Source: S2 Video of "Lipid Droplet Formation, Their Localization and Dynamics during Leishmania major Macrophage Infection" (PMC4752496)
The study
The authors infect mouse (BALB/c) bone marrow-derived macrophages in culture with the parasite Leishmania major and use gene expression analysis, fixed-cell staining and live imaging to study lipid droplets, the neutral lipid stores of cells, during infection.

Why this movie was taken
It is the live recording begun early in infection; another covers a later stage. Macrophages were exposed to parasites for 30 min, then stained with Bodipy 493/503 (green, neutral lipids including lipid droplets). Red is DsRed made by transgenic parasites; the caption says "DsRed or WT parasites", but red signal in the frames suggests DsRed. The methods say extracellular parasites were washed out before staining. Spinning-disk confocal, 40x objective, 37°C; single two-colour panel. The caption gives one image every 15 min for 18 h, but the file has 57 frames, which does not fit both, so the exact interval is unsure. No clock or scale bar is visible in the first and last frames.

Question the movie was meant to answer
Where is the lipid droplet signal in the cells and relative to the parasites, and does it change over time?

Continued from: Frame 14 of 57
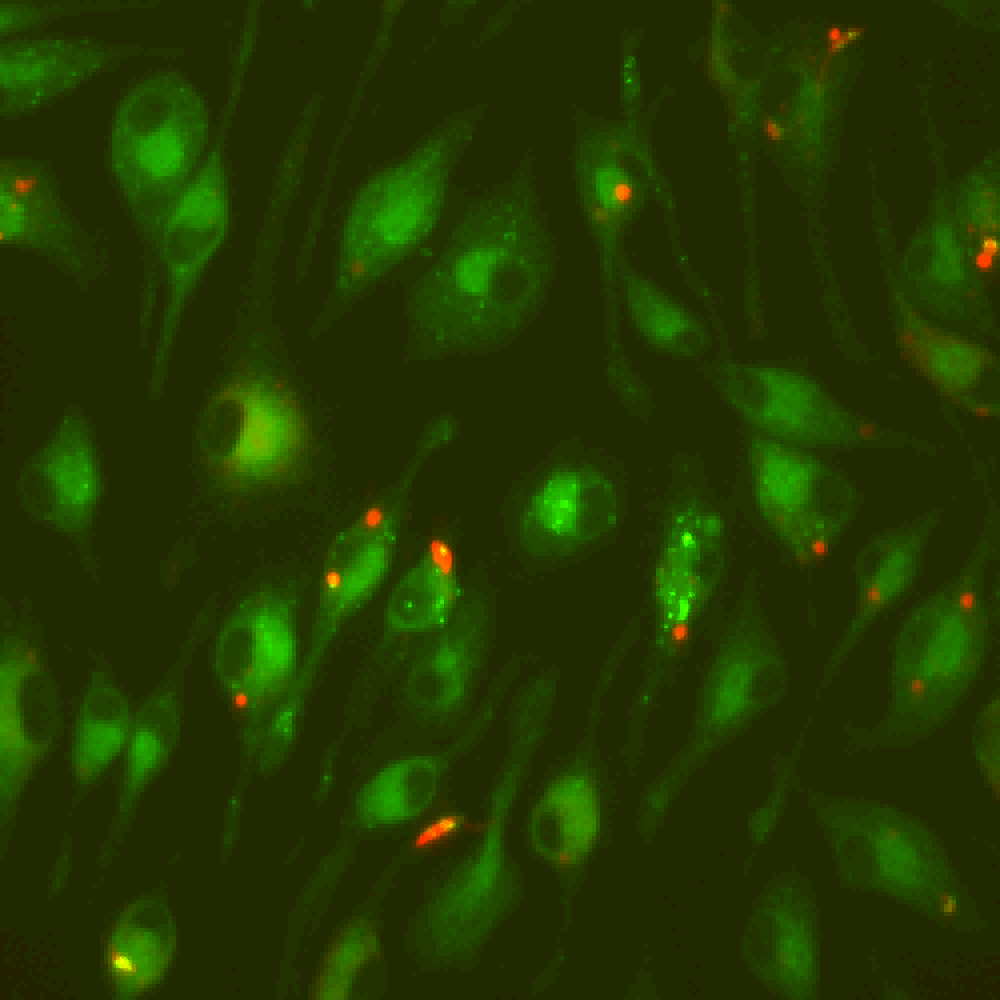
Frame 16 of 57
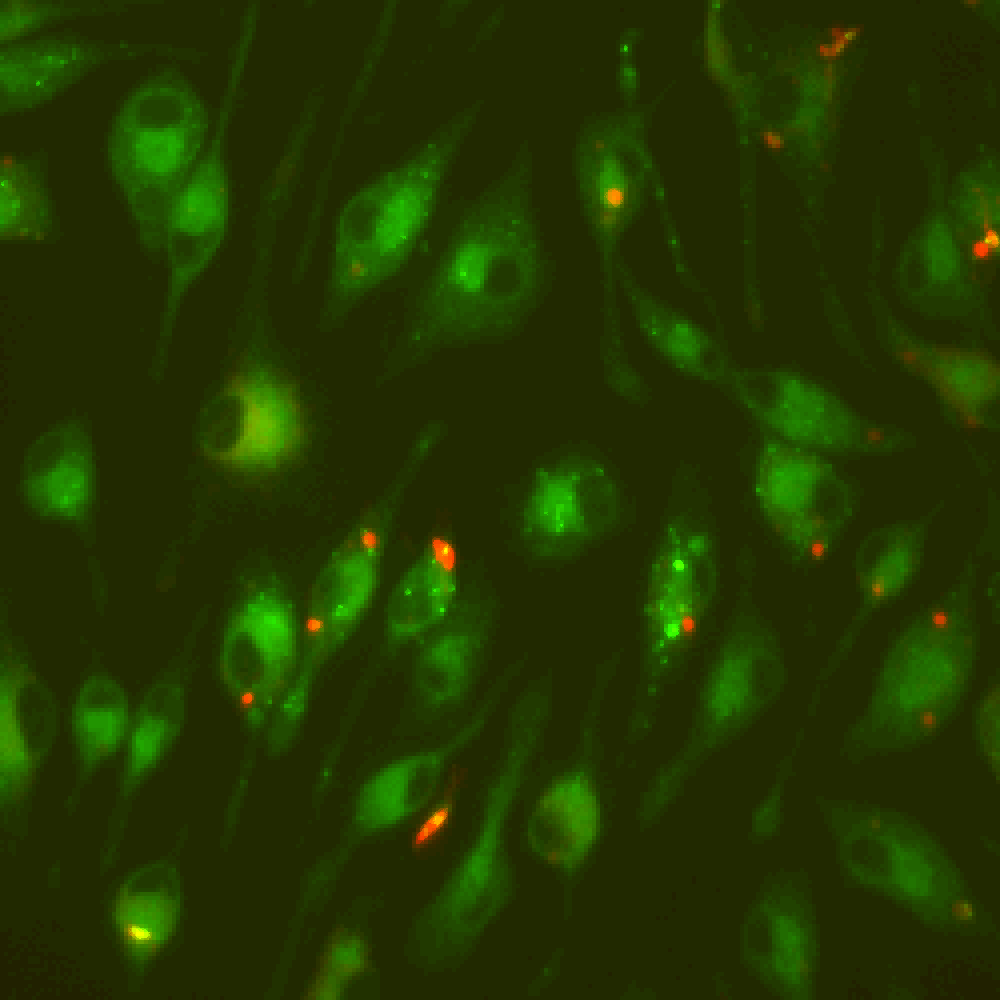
Macrophages move their contents past parasites, so who lies next to whom keeps changing. In the droplet-rich cell, cytoplasm and puncta advance toward the infected pole while the parasite hardly moves, leaving it beside one large round Bodipy body. That again suggests proximity set by cell movement rather than droplet recruitment. Fewer, larger bodies now stand out there, consistent with clustering, fusion or growth.

The doubly infected spindle cell shifts rearward with both parasites. The lower one loses its Bodipy-bright centre as puncta appear in the nearby host cytoplasm, so some overlap is temporary, by separation or depth. Elsewhere, the strongly Bodipy-associated parasite keeps its overlap as its host moves.

The free-looking promastigote pivots almost in place, swinging its flagellum-like thread while retaining internal Bodipy signal, which supports parasite lipid.

The recently divided daughters spread and touch; both gain fine puncta, including the sister without visible DsRed. Droplet formation is plausible, though focus contributes.

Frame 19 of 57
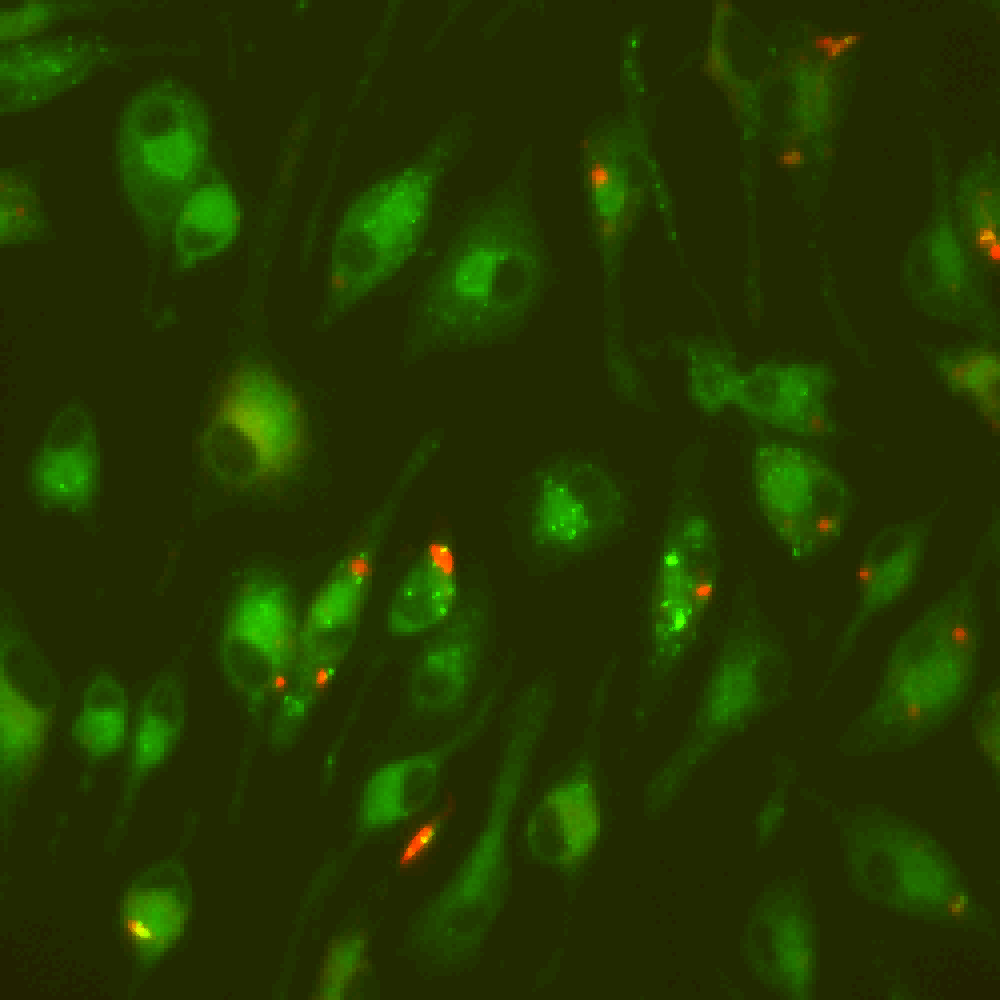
Several macrophages pull in their processes and tow their parasites along. The touching daughters from the second division stay spread, then shorten abruptly into compact cells joined by a narrow neck. Actomyosin contraction probably drives this; the neck could be adhesion or an unsevered midbody bridge. The faint DsRed spot stays with its original daughter. Another macrophage quickly rounds up against its neighbour but keeps its nuclear outline, so this is retraction, with no sign yet of mitosis. A DsRed body appears among the cells in frame 17 alone, without matching Bodipy, as a swimming parasite passing between exposures would.

The macrophage between the free-looking promastigote and the droplet-rich cell has lost its compact parasite; DsRed is now only a haze beside its nucleus, again consistent with breakdown.

In the droplet-rich cell, the parasite moves along the margin away from the droplet cluster, further weakening the case for stable recruitment. The large round Bodipy body now looks like an irregular clump, which favours clustering over fusion.

The reverse happens in the doubly infected spindle cell: its lower parasite slides past the nucleus and ends beside a small droplet. The central macrophage, whose DsRed spot has already faded, shows sharper puncta clustered beside its nucleus but no clear rise in their number.

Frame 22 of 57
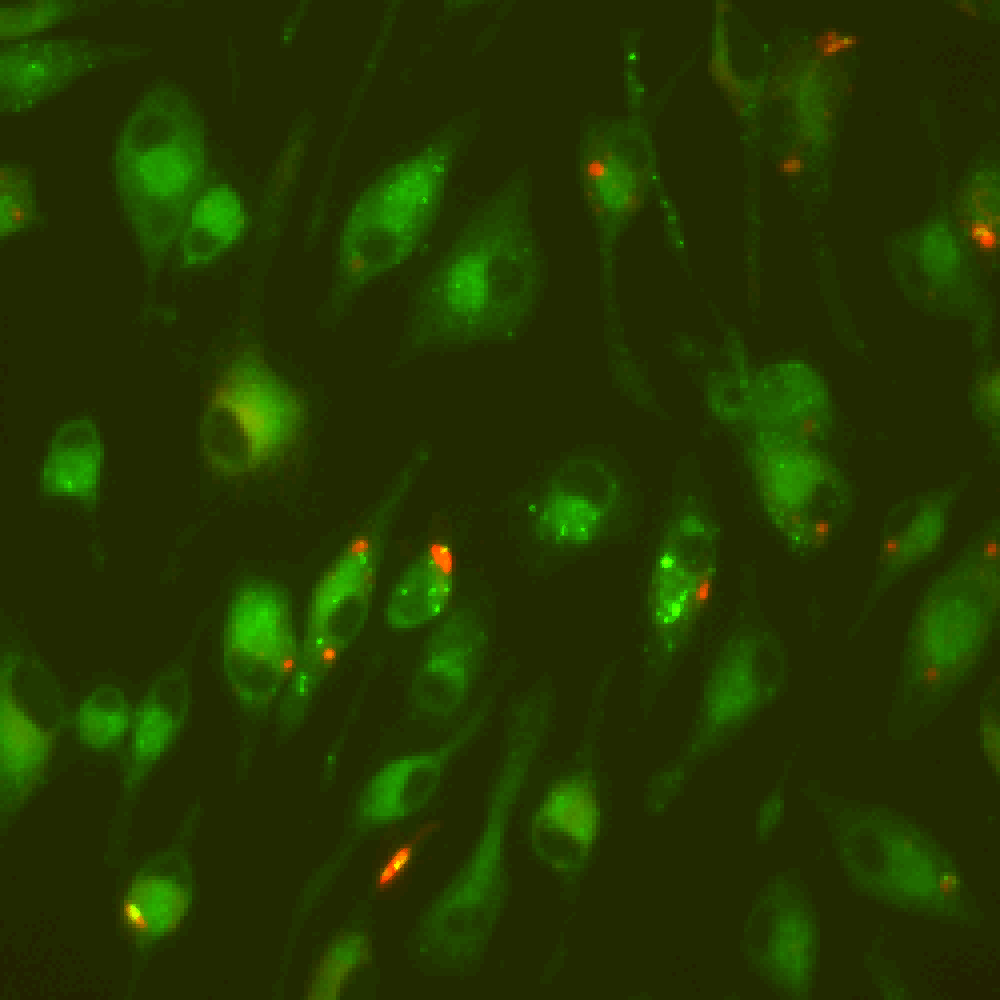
The two daughters of the second division are still reshaping and remain in contact. They lose the narrow neck and broaden against each other within one frame. One daughter then shrinks to a small body around its nucleus, while the sister with the faint DsRed spot becomes a smooth dome pressed against the infected macrophage below. Its nuclear outline is now hard to see, but a second mitosis so soon is unlikely; overlap in depth is a simpler explanation.

In the doubly infected spindle cell, the nucleus and both parasites advance together. Droplets appear on both sides of the lower parasite, then end up mostly separate, whereas the upper one keeps small droplets beside it. Proximity therefore differs between parasites even within one host.

The free-looking promastigote now moves with its flagellum-like thread trailing, so drift or backward swimming is possible; its Bodipy signal stays inside, supporting parasite lipid. The droplet-rich cell's clump shifts nearer its marginal parasite, but overall load shows no clear rise.

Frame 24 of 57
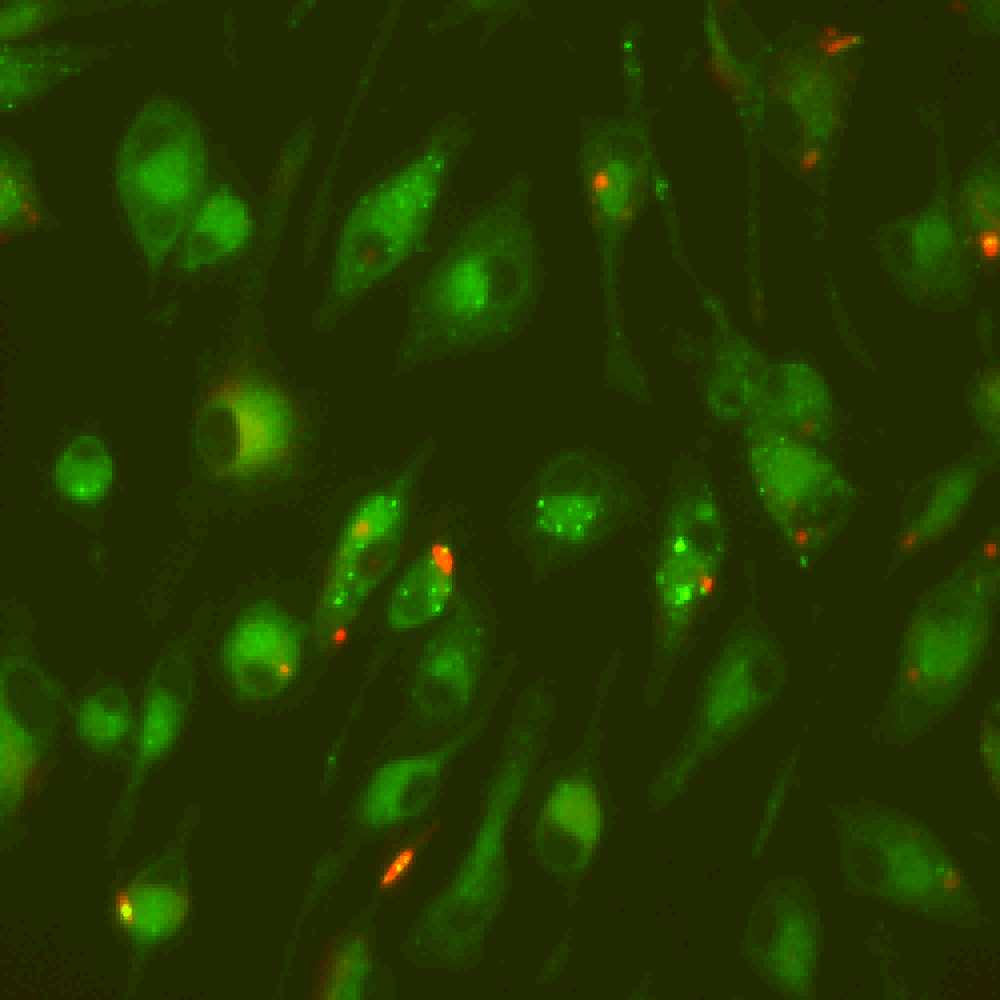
The doubly infected spindle cell migrates on, carrying its contents forward together. In frame 23 its nucleus and both parasites have advanced, one at the leading end and the other just behind the nucleus, while droplets lie along the tail beside and behind the lower parasite. One frame later the nucleus has moved further and the droplets have closed up behind it, probably carried by actomyosin contraction and microtubule motors. The DsRed image repeats frame 23 exactly, so neither parasite's place in the advanced cell can be judged, and the lower one only seems to be left in the tail.

The neighbouring infected macrophage rounds up within one frame, while DsRed is still live, and its parasite stays close to the nucleus and margin. The nuclear outline persists, so this is retraction rather than mitosis.

In the central macrophage, whose DsRed spot faded earlier, perinuclear puncta stand out more sharply without becoming more numerous. Persistence since frame 19 favours real droplets, although focus may contribute. The free-looking promastigote hardly moves and had internal Bodipy signal when both channels were last live.

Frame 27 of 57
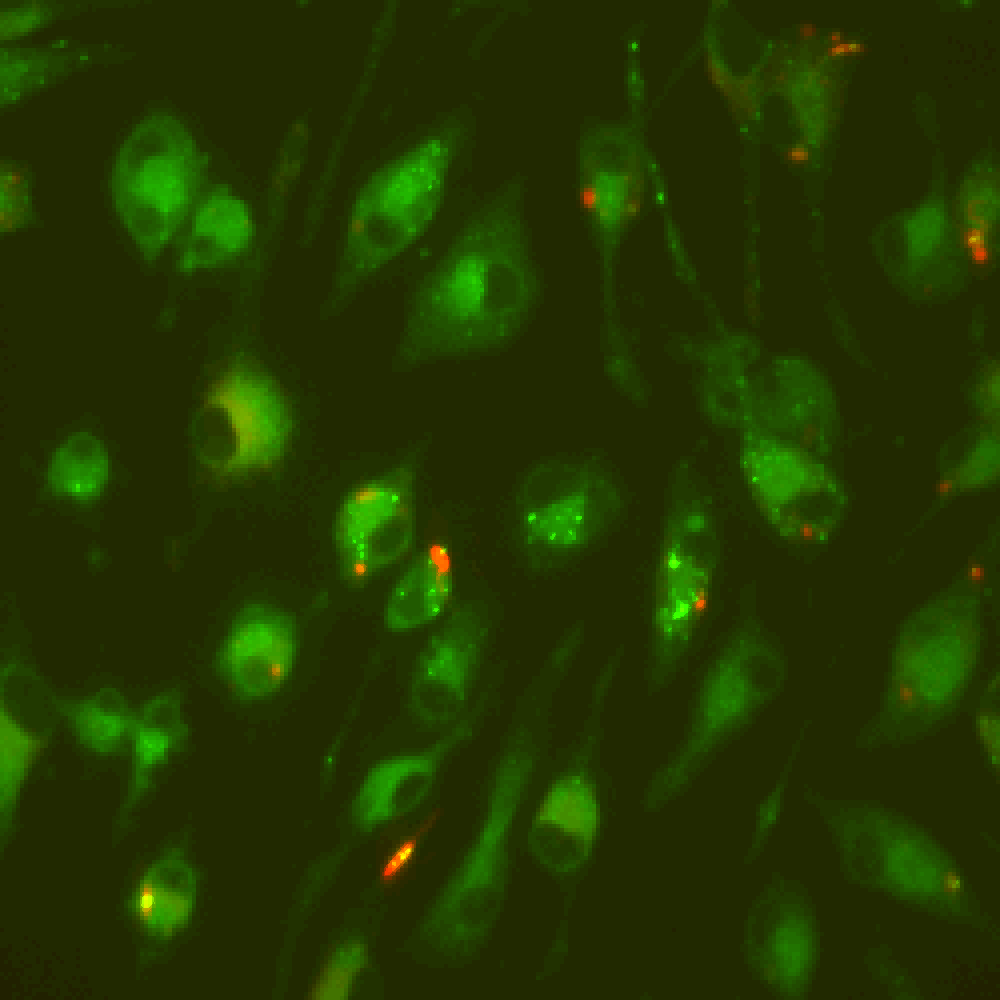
The doubly infected spindle macrophage gathers itself into a compact cell without leaving its parasites behind. With DsRed live again, the lower parasite lies just behind the nucleus, having advanced with it since frame 23, and the upper one is still at the front. The rear tail is then drawn in over two frames, probably by actomyosin contraction as rear adhesion releases, until the lower parasite sits at the new rear margin. Its travel with the nucleus shows it is held by the host, inside or firmly attached, rather than fixed to the dish. Droplets end up in a short row from the perinuclear cytoplasm to this parasite, a closeness that cell compaction explains without recruitment.

Elsewhere, the parasite in a broad macrophage near the corner of the field keeps the Bodipy overlap it already had. Parasite lipid or an adjacent host droplet would both fit. The strongly Bodipy-associated parasite keeps its overlap as its host compacts and the parasite moves over the cell body.

The central macrophage, now without visible DsRed, retains its perinuclear puncta without a clear further rise. The droplet-rich cell's clumps rearrange beside its marginal parasite, and the free-looking promastigote barely moves.

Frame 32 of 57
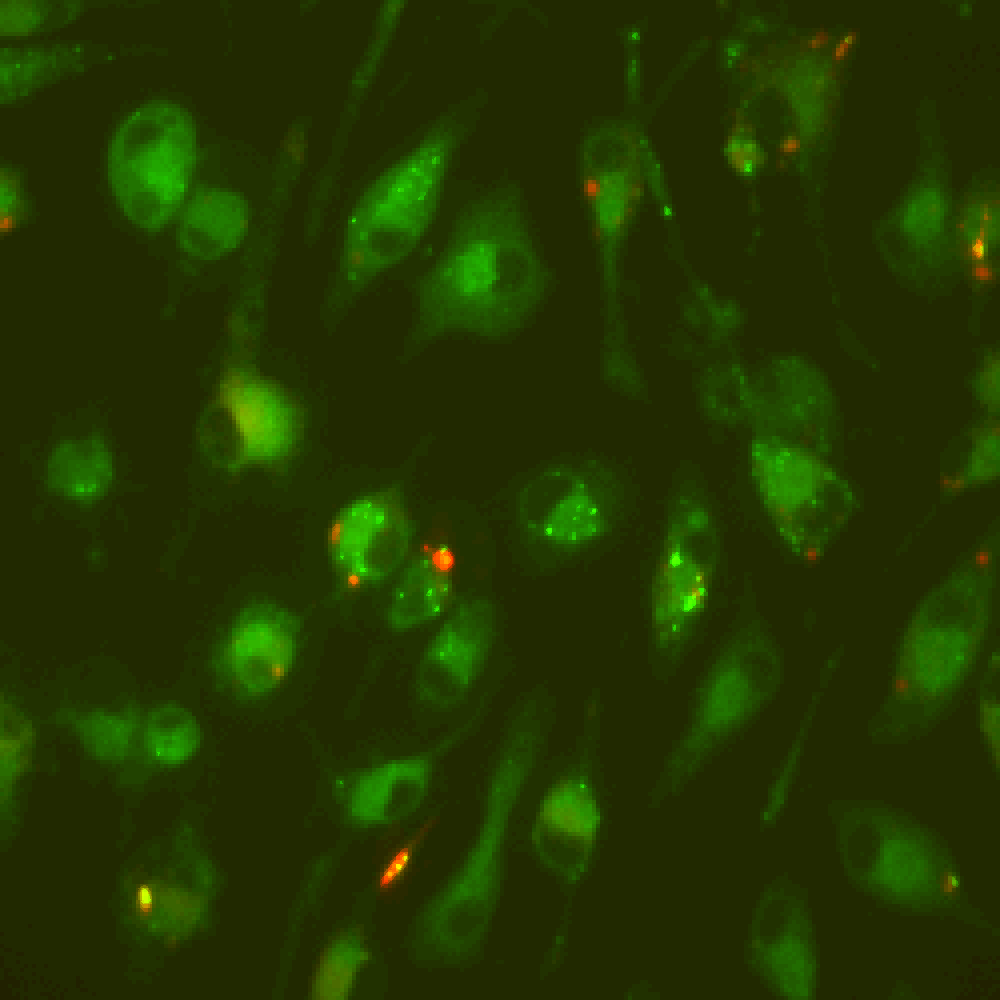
The macrophage carrying the strongly Bodipy-associated parasite spreads again, and its parasite keeps its lipid. Between frames 28 and 30 the host flattens and its diffuse Bodipy dims as the cytoplasm thins, yet the parasite's spot stays bright. That favours lipid inside the parasite or tightly bound to it over signal from overlying host cytoplasm.

Elsewhere, proximity still varies. In the droplet-rich cell, the parasite moves back from the margin and overlaps a bright clump, without a rise in load, so mixing of contents explains it as well as recruitment. Its DsRed peak drops by about half over these frames while the parasite in the corner macrophage stays as bright, so bleaching alone fits poorly and loss of parasite integrity is possible. In the doubly infected cell, the upper parasite slides around the margin of the now rounder body. The corner macrophage's Bodipy spot lies beside its parasite in frame 32, after overlapping it, which rotation or movement between exposures could explain.

The long-tailed cell beside the multiply infected macrophage at the field's edge loses its tail and collapses into granular bodies with Bodipy and DsRed spots. Retraction is possible; death and uptake by the neighbour would look similar.

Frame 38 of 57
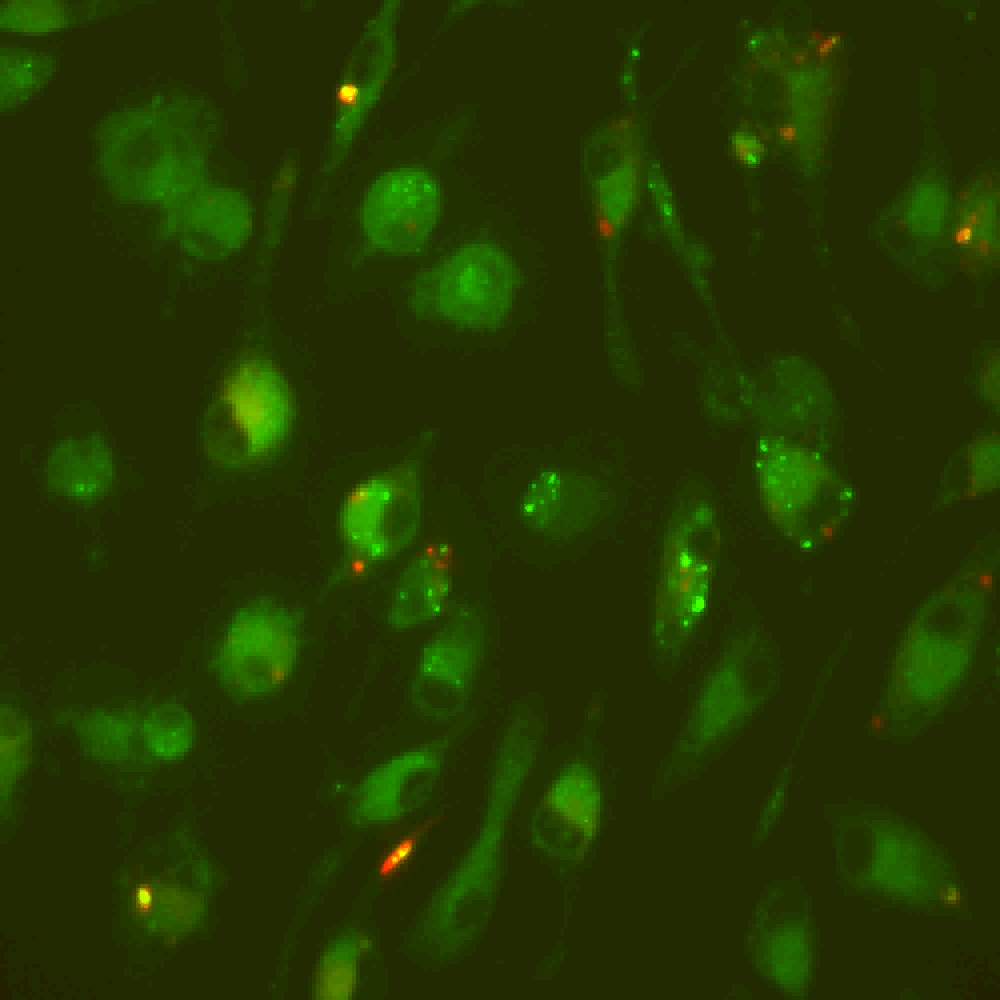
A bright DsRed parasite disappears abruptly from the infected macrophage touching the doubly infected cell. It stays compact and bright until frame 37; one frame later about 60% of the DsRed in and around this host is gone, leaving dim spots mixed with Bodipy puncta. At least one dim spot already lay beside the bright body. Unlike the slow breakdown earlier, the host gains no DsRed haze, so departure of a motile parasite or sudden rupture with loss of DsRed fits better than gradual digestion; debris or smaller parasites could form the remaining spots.

Meanwhile, an infected macrophage enters along a long process, its parasite close to the advancing nucleus and still strongly overlapped by Bodipy, so this lipid too travels with a parasite.

Host droplets follow other rules. The central macrophage, long without visible DsRed, contracts, loses its nuclear outline and dims, while its puncta pack to one side; retraction, a depth shift or injury could do this. The infected macrophage beneath the second-division daughters has larger, brighter puncta along its margin, some away from its small DsRed spot, favouring droplet growth or clustering without recruitment.

A puncta-bearing spindle cell, with a faint DsRed spot, rounds and stays spherical, perhaps entering mitosis. Its neighbour then contracts abruptly.

